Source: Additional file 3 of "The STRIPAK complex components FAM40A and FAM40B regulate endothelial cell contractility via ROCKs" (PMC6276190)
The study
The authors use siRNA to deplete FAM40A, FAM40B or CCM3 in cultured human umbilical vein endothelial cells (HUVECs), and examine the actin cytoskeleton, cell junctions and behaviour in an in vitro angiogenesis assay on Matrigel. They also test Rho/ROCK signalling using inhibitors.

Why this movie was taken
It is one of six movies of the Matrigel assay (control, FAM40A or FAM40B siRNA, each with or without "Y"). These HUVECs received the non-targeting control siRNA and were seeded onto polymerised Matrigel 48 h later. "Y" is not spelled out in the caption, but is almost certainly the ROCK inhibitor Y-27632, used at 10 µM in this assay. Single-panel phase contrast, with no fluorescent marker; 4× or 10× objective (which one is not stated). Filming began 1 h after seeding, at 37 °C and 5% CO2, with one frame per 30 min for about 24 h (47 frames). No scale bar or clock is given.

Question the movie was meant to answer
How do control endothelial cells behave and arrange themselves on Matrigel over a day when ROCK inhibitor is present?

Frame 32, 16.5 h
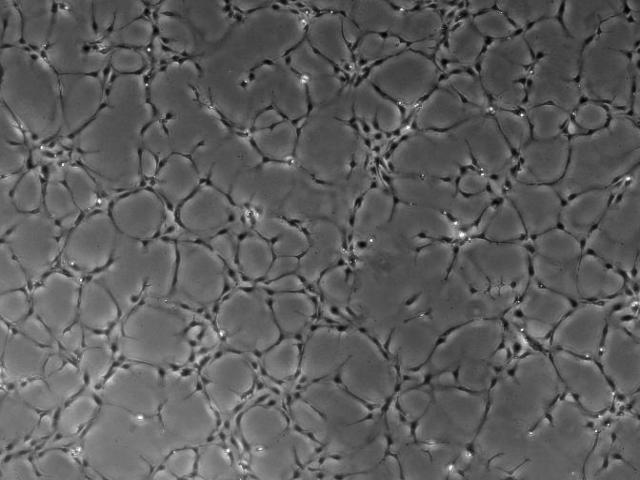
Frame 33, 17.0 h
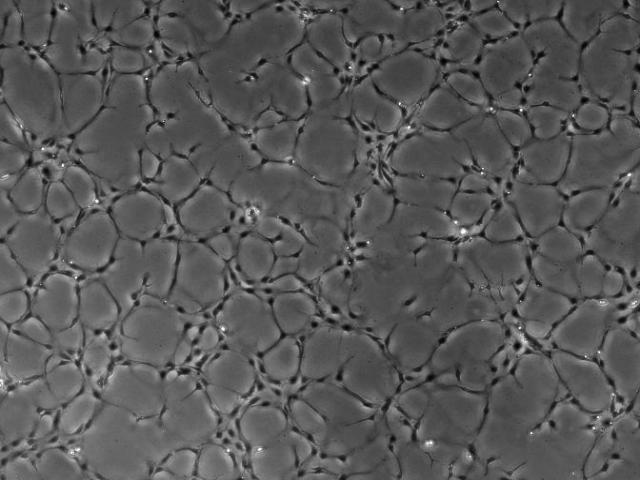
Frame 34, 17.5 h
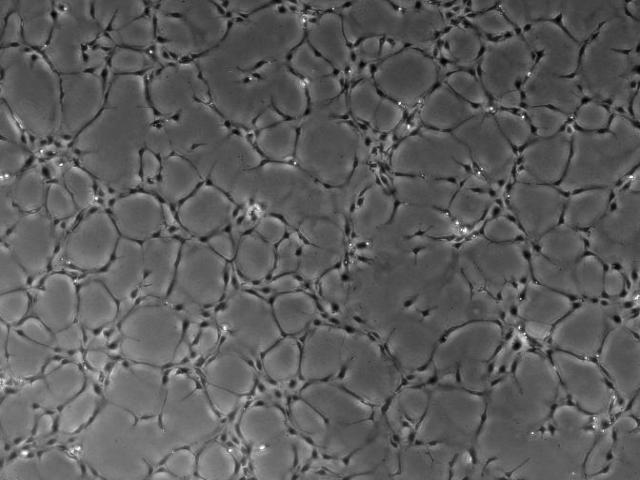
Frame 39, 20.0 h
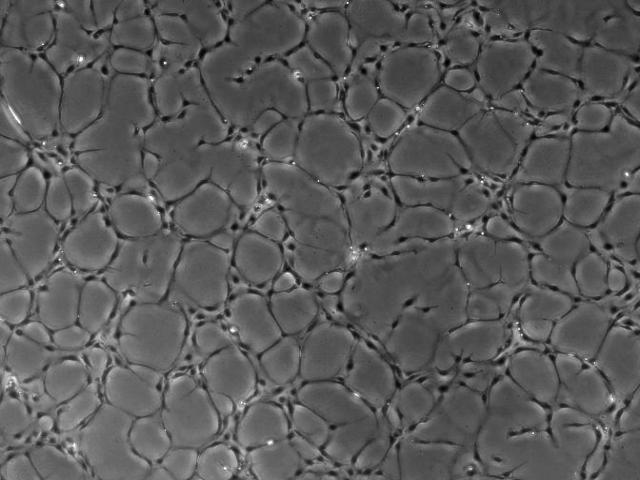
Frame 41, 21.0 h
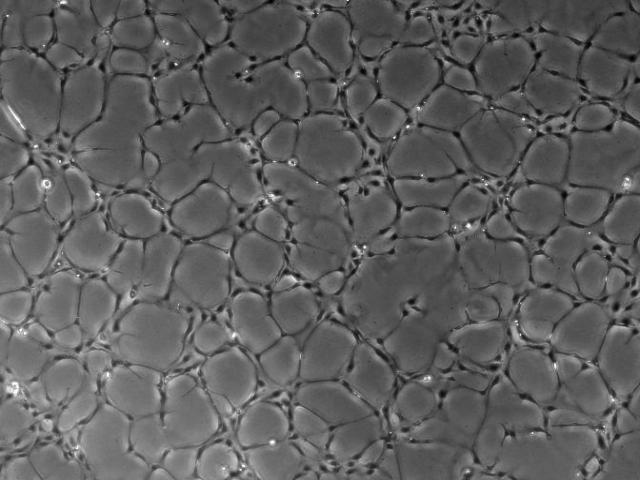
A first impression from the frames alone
New spaces open inside cell clusters and become stable round holes. Seen: a compact flank opens into a little ring by 16.5 h and is rearranged at 17.0 h. By about 19 h one rounded hole occupies this place, and it lasts to 24 h without collapsing. A second small round hole becomes clear within a nearby junction at about 20 h and also lasts to 24 h. Inference: spaces may be added in two ways, by bridges thrown across large voids and by holes opening within crowded junctions as cells separate. The second is loosely like pillar-based splitting in vessels, though only by analogy. Small holes would be expected to close if cord tension dominated.

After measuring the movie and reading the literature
Small round holes descend from older gaps
Two small round holes in a network of blood-vessel cells on gel do last to the end of filming, but both (2 of 2) trace back to older cell-free gaps that narrowed and then widened, rather than to new openings inside a packed group of cells.

Two limits come first. Frames are 30 minutes apart and neither membrane nor gel is labelled, so the direct test of a junction opening cannot be run here. And the site was matched by eye, since no coordinates were given.

The reader saw two small round holes appear in crowded flanks of an endothelial network under ROCK inhibition and persist to 24 h, and proposed that spaces are added by cells parting inside clusters. Both holes are real and persist (2 of 2). Neither is seen to open from a closed cluster (0 of 2).

The site fits a large mesh at x~150, y~335, with one hole on its right flank and another at a lower-left junction. In the right flank at 15.0 h there are already two slots, separated by a thin strand. The left slot becomes the ring seen at 16.5 h and then closes, its radius falling from 7 to 3 pixels by 18.5 h. The right slot lasts. It had been an open bay, was bounded by strands at 15 h, narrowed to about 5 pixels and grew to about 15 as its walls moved apart. The reader seems to have joined two different spaces.

The lower-left hole was an ordinary mesh of radius about 15 pixels at 12.5 h, was squeezed to about 8 at 19-19.5 h, and rounded up to about 12. At its smallest it looks like a new gap in a junction. A stricter threshold gave smaller radii in both holes, but it also failed on plainly open meshes.

Elsewhere, 45 of 49 small final meshes had almost no cell cover just before their track began, and one had a third, an unverified candidate for opening. Three other movies gave 0 of 118 at the same setting, and two candidates at a looser one. Overlaid clusters were recognised in all 15 control tracks that reached the test, but 10 of 25 broke first. Rare openings elsewhere remain possible.

The best explanation is familiar remodelling. What moves the walls, and whether strands bridged or slid into place, is untested. The splitting analogy has no support, as no lumen or pillar is visible.

The source paper shows small rounded loops with Y-27632, plotted at roughly 180% of control (Fig. 7d), but does not trace loop origins. Lacuna formation, merging and closure on Matrigel are measured in PMC12074657, and smaller cell-free areas under Y27632 in PMC6834294. What is left is one squeezed mesh that re-widened, with no shown difference from control.

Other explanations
1. Opening within a crowded cluster by cell separation (the reader's reading). FOR: walls are thick and crowded at frames 30-32 and 35-38, hole 1 narrows to about 5 px before growing, and threshold 5 gives smaller radii. AGAINST: both spaces trace to larger free areas hours earlier, and the ring that looks new closes. About 10%.
2. Focus or phase halo changing contrast. FOR: small spaces are filled by bright halo. AGAINST: radii change and there is no sharpness jump. May add to 'becomes clear at 20 h'; about 15% as the main reason for that impression, and compatible with the best explanation.
3. Gel tearing beneath the cells. FOR: PMC6834294 argues that contractility tears the cell-Matrigel composite. AGAINST: the spaces were already cell-free. No gel marker, so untested; under 5% as the origin.
4. ROCK inhibition protects small holes. FOR: in a greedy forward tracker, closures within 5 h were 1/79 starts in siControl+Y against 10/65 in siControl. AGAINST: 23/101 in siFAM40A+Y and 8/81 in siFAM40B+Y, both with inhibitor. Starts overlap and the tracker slips into larger neighbours. Not supported.

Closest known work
Nearest: PMC12074657 (opened, passages). Endothelial cells on Matrigel, 24 h at 15-min intervals; lacuna numbers rise then fall through merging, closing of small lacunae and formation of new ones. Same assay and kinds of event; no ROCK inhibitor in the passages read. Left as new: only one example of a squeezed mesh re-widening, under inhibitor, with no shown difference from control.
PMC6834294 (opened, passages): Y27632 or blebbistatin slows hole expansion and leaves smaller cell-free areas; the model has ongoing small-hole nucleation. Inhibitor data are from A431 cells.
PMC2528254 (opened, passages): in simulation, smaller lacunae disappear and larger ones subdivide by sprouting.
PMC10706262 (opened, passages): in the zebrafish caudal vein plexus, meshes formed mainly by sprouting, then grew, reshaped, split and merged. Perfused vessels, so only an analogy; no lumen or pillar is visible here.

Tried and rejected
Radius at threshold 5: noisy, and smaller than my reading (figures given). Greedy basin tracking slips into larger neighbours; its minimum-radius and closure counts are not used, though it found 1 of 56 small meshes in siFAM40A+Y with a minimum under 3 px and none in the other three movies. Maximum-free-radius test: failed its positive control (3/25), so its zero counts are discarded; the cell-cover cutoff of 0.3 was then chosen after seeing that control. Drift and focus checks found no artefact. Other rings at frame 32, e.g. upper right (x~470, y~180), were viewed but fit the description less well.

